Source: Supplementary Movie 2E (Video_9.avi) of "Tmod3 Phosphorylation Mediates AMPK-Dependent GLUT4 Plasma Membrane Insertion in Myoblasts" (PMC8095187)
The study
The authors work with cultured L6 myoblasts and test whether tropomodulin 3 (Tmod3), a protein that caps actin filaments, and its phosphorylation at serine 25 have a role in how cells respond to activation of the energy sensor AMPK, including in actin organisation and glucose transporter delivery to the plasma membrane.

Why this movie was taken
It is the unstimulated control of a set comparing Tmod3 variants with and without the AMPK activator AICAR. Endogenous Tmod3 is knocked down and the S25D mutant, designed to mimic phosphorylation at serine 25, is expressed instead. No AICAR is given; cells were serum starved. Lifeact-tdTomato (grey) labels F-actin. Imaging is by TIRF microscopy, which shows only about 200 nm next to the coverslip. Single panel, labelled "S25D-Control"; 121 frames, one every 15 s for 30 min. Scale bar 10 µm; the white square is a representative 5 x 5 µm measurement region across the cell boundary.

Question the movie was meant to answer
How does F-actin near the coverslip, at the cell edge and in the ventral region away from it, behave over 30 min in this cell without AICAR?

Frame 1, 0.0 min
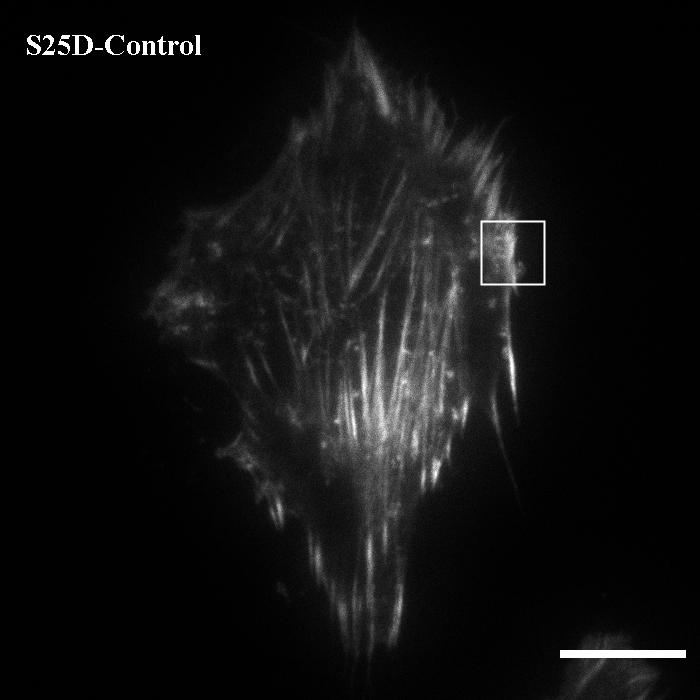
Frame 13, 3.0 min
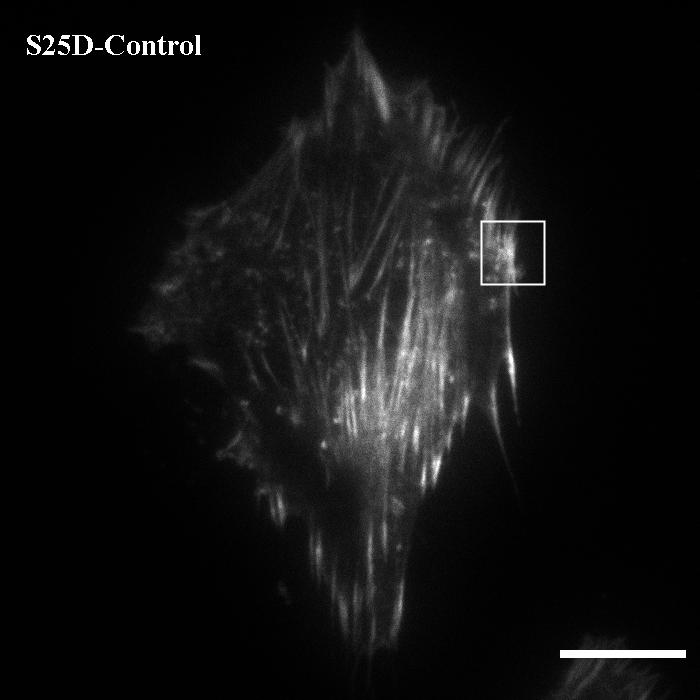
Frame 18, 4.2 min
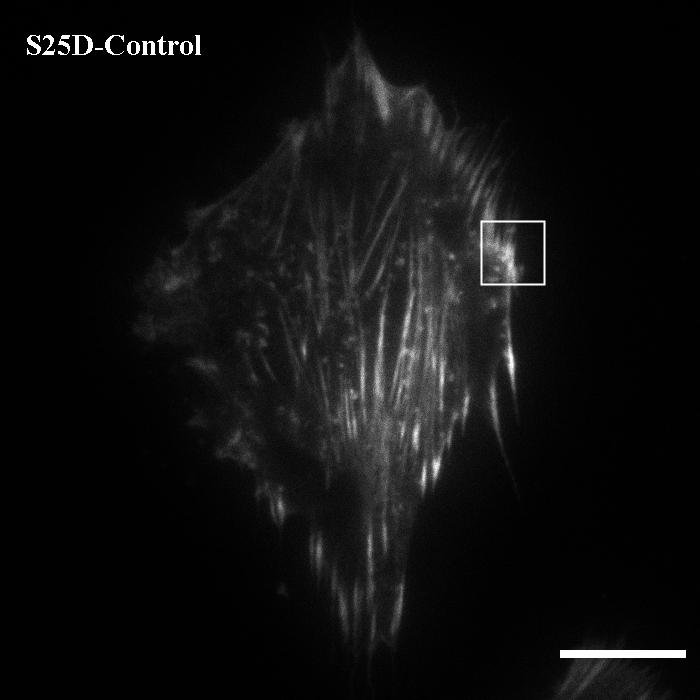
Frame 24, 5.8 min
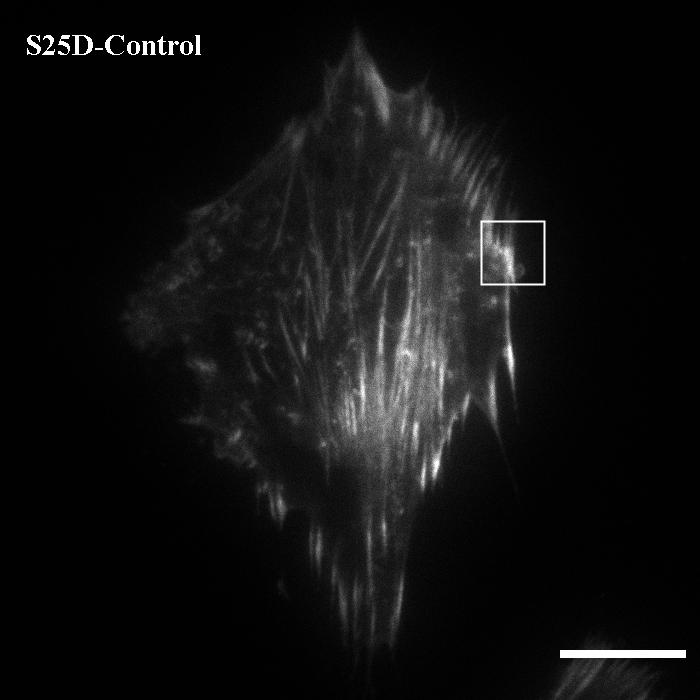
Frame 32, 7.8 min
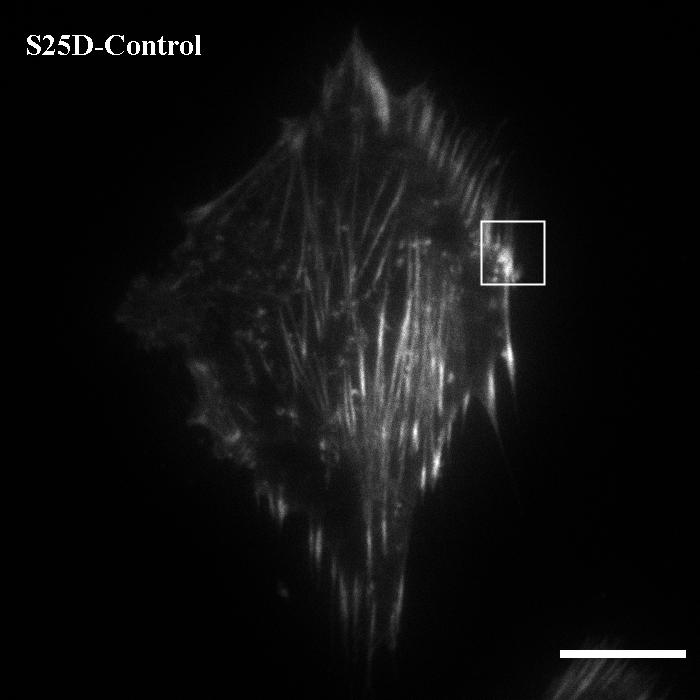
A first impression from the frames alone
A diffuse F-actin layer builds and clears nine times over the same stress fibres, about every 3.3 min. Seen: haze is thick at the start, then peaks near 3, 6.3, 10, 12.5, 15.5, 19, 22, 25.6 and 29 min. The long fibres hold position and the bright marginal bundle ends do not rise with it, which argues against a whole-field focus change. Known: adherent cells can show Rho/myosin or Arp2/3 cortical pulses. The background does not predict a minute-scale ventral oscillation in an unstimulated, serum-starved myoblast expressing S25D Tmod3. Inference: an excitable cortical network lies over a contractile array. Periodic Ca2+ signals, or the ventral membrane rising and settling within the TIRF field, would look the same. This is one cell, so S25D cannot be named as the cause.

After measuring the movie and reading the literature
Rhythmic local actin pulses beneath one myoblast
In one unstimulated muscle precursor cell, a soft actin signal on the cell's underside brightened and faded in the same patch about every three and a quarter minutes (eight clear pulses), and in seven of the eight the patch also appeared to shorten slightly; the cause was not tested.

In this one cell, a diffuse Lifeact signal over the central-lower stress-fibre array brightens and fades in eight clear pulses, after a partial first one, at intervals of 3.25 +/- 0.48 min and 1.2-1.4 fold per pulse. Its autocorrelation matches the most extreme of 2,000 red-noise surrogates. The reader's ninth pulse is marginal.

What could not be tested comes first. There is no membrane, myosin, Rho or Ca2+ channel, no inhibitor, and no second S25D control cell. Cause and mechanism are therefore inference, and none of the five other movies opened shows such a patch (detector window chosen after seeing this movie).

Instrument rhythm is a serious concern, because four of those five movies carry a mostly whole-field ripple with top periods of 0.7-1.9 min despite Perfect Focus. The present rhythm is slower, strongest in one patch of about 80-95 um2, absent from the neighbouring cell (r=0.09), and variable in shape. The rest of the same cell does follow weakly (r about 0.4-0.55).

In the first 12 min the haze adds to the fibres without raising their contrast (slope 0.00; 0.93 expected for proportional brightening). Later the contrast follows partly (0.53 and 0.20 against 1.07), and array sharpness falls with the haze. The patch brightens without a consistent travelling direction.

The fibres do not simply hold still. Patches above and below the haze converge by 2.0-4.4 px over 190 px in seven of eight pulses, about 15 s after the intensity peak (r=0.67; null 95% 0.26). The 12.5 min pulse shows none. Haze alone biases the tracker: a static synthetic cell with textured haze reaches r=0.92, but with 2.9 px per unit against 11.7 measured. The S25A movie has a similar slope (11.2) with a correlation inside its null, and a more distant patch pair here gives only r=0.26. I therefore hold local actomyosin contraction with cortical actin gathering at about 65%, and height change or thickening as sole cause of the brightening at about 22%.

The source paper's Figure 5 and Supplementary Figure 5 show the experiment as 5-min stills and cell averages, without a visible cycle for S25D control. The nearest paper opened reports ventral myosin pulses that build cortical stress fibres; Rho/GEF-H1 pulses and Ca2+-linked contractions are also known. What remains new is one large, repeating patch in one myoblast. Nothing here links it to Tmod3 phosphorylation.

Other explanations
1) Membrane/cortex height change or cytoplasmic thickening bringing more Lifeact into the TIRF field: 0.22 as sole cause of the brightening. For: diffuse; array sharpness falls with it (r -0.70); fibre contrast follows partly after 12 min. Against: fibre contrast does not follow in 0-12 min, but fibres fixed at the coverslip under a moving cortex would look the same, so it is not excluded. 2) Focus or TIRF-angle oscillation: 0.05. For: sister movies have a whole-field ripple despite Perfect Focus; the rest of this cell follows weakly. Against: different period, patch-limited amplitude, neighbour r=0.09, patch shape changes. 3) Travelling Arp2/3 or Cdc42 actin waves: about 0.05; against: no consistent direction. 4) Periodic Ca2+ signals upstream: compatible with the best explanation and not distinguishable here. 5) S25D as cause: no evidence, one cell.

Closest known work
Nearest opened: PMC7877910 (Lehtimaki 2021, passages): NMIIA pulses at the ventral cortex of U2OS cells reorganise cortical actin into stress fibres, more often under the nucleus. Same: ventral TIRF pulses near stress fibres. Left as new here: a repeating standing patch of about 80-95 um2 in a myoblast, with a period of about 3.25 min, in one cell; theirs are called stochastic. PMC7710677 (Kamps 2020, passages): Rho/GEF-H1/myosin contraction pulses in TIRF; differs by Rho readout and raised GEF-H1 or nocodazole. PMC13646499 (2026, passages): same network, spontaneous pulses with F-actin and myosin recruitment. PMC3653915 (passages): myofibroblast Ca2+ oscillation periods 109-139 s, linked to about 400 nm contractions; similar amplitude, shorter period, different readout. PMC4354152 (adipocyte Tmod3, abstract only): no oscillation named. Baird 2017 and Graessl 2017 are cited inside these papers and were not opened.

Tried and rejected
Whole-field instrument rhythm: largely rejected for this movie (neighbour r=0.09, different period) but present in other movies. Uniform multiplicative brightening: rejected for 0-12 min, only partly afterwards. Travelling wave: no consistent direction. Tracking bias from haze: present (r 0.47-0.92) but too small in amplitude. Immobile fibres: not supported. Marginal-tip test: unusable box. First bias-control run returned nothing and the second failed; neither is used.

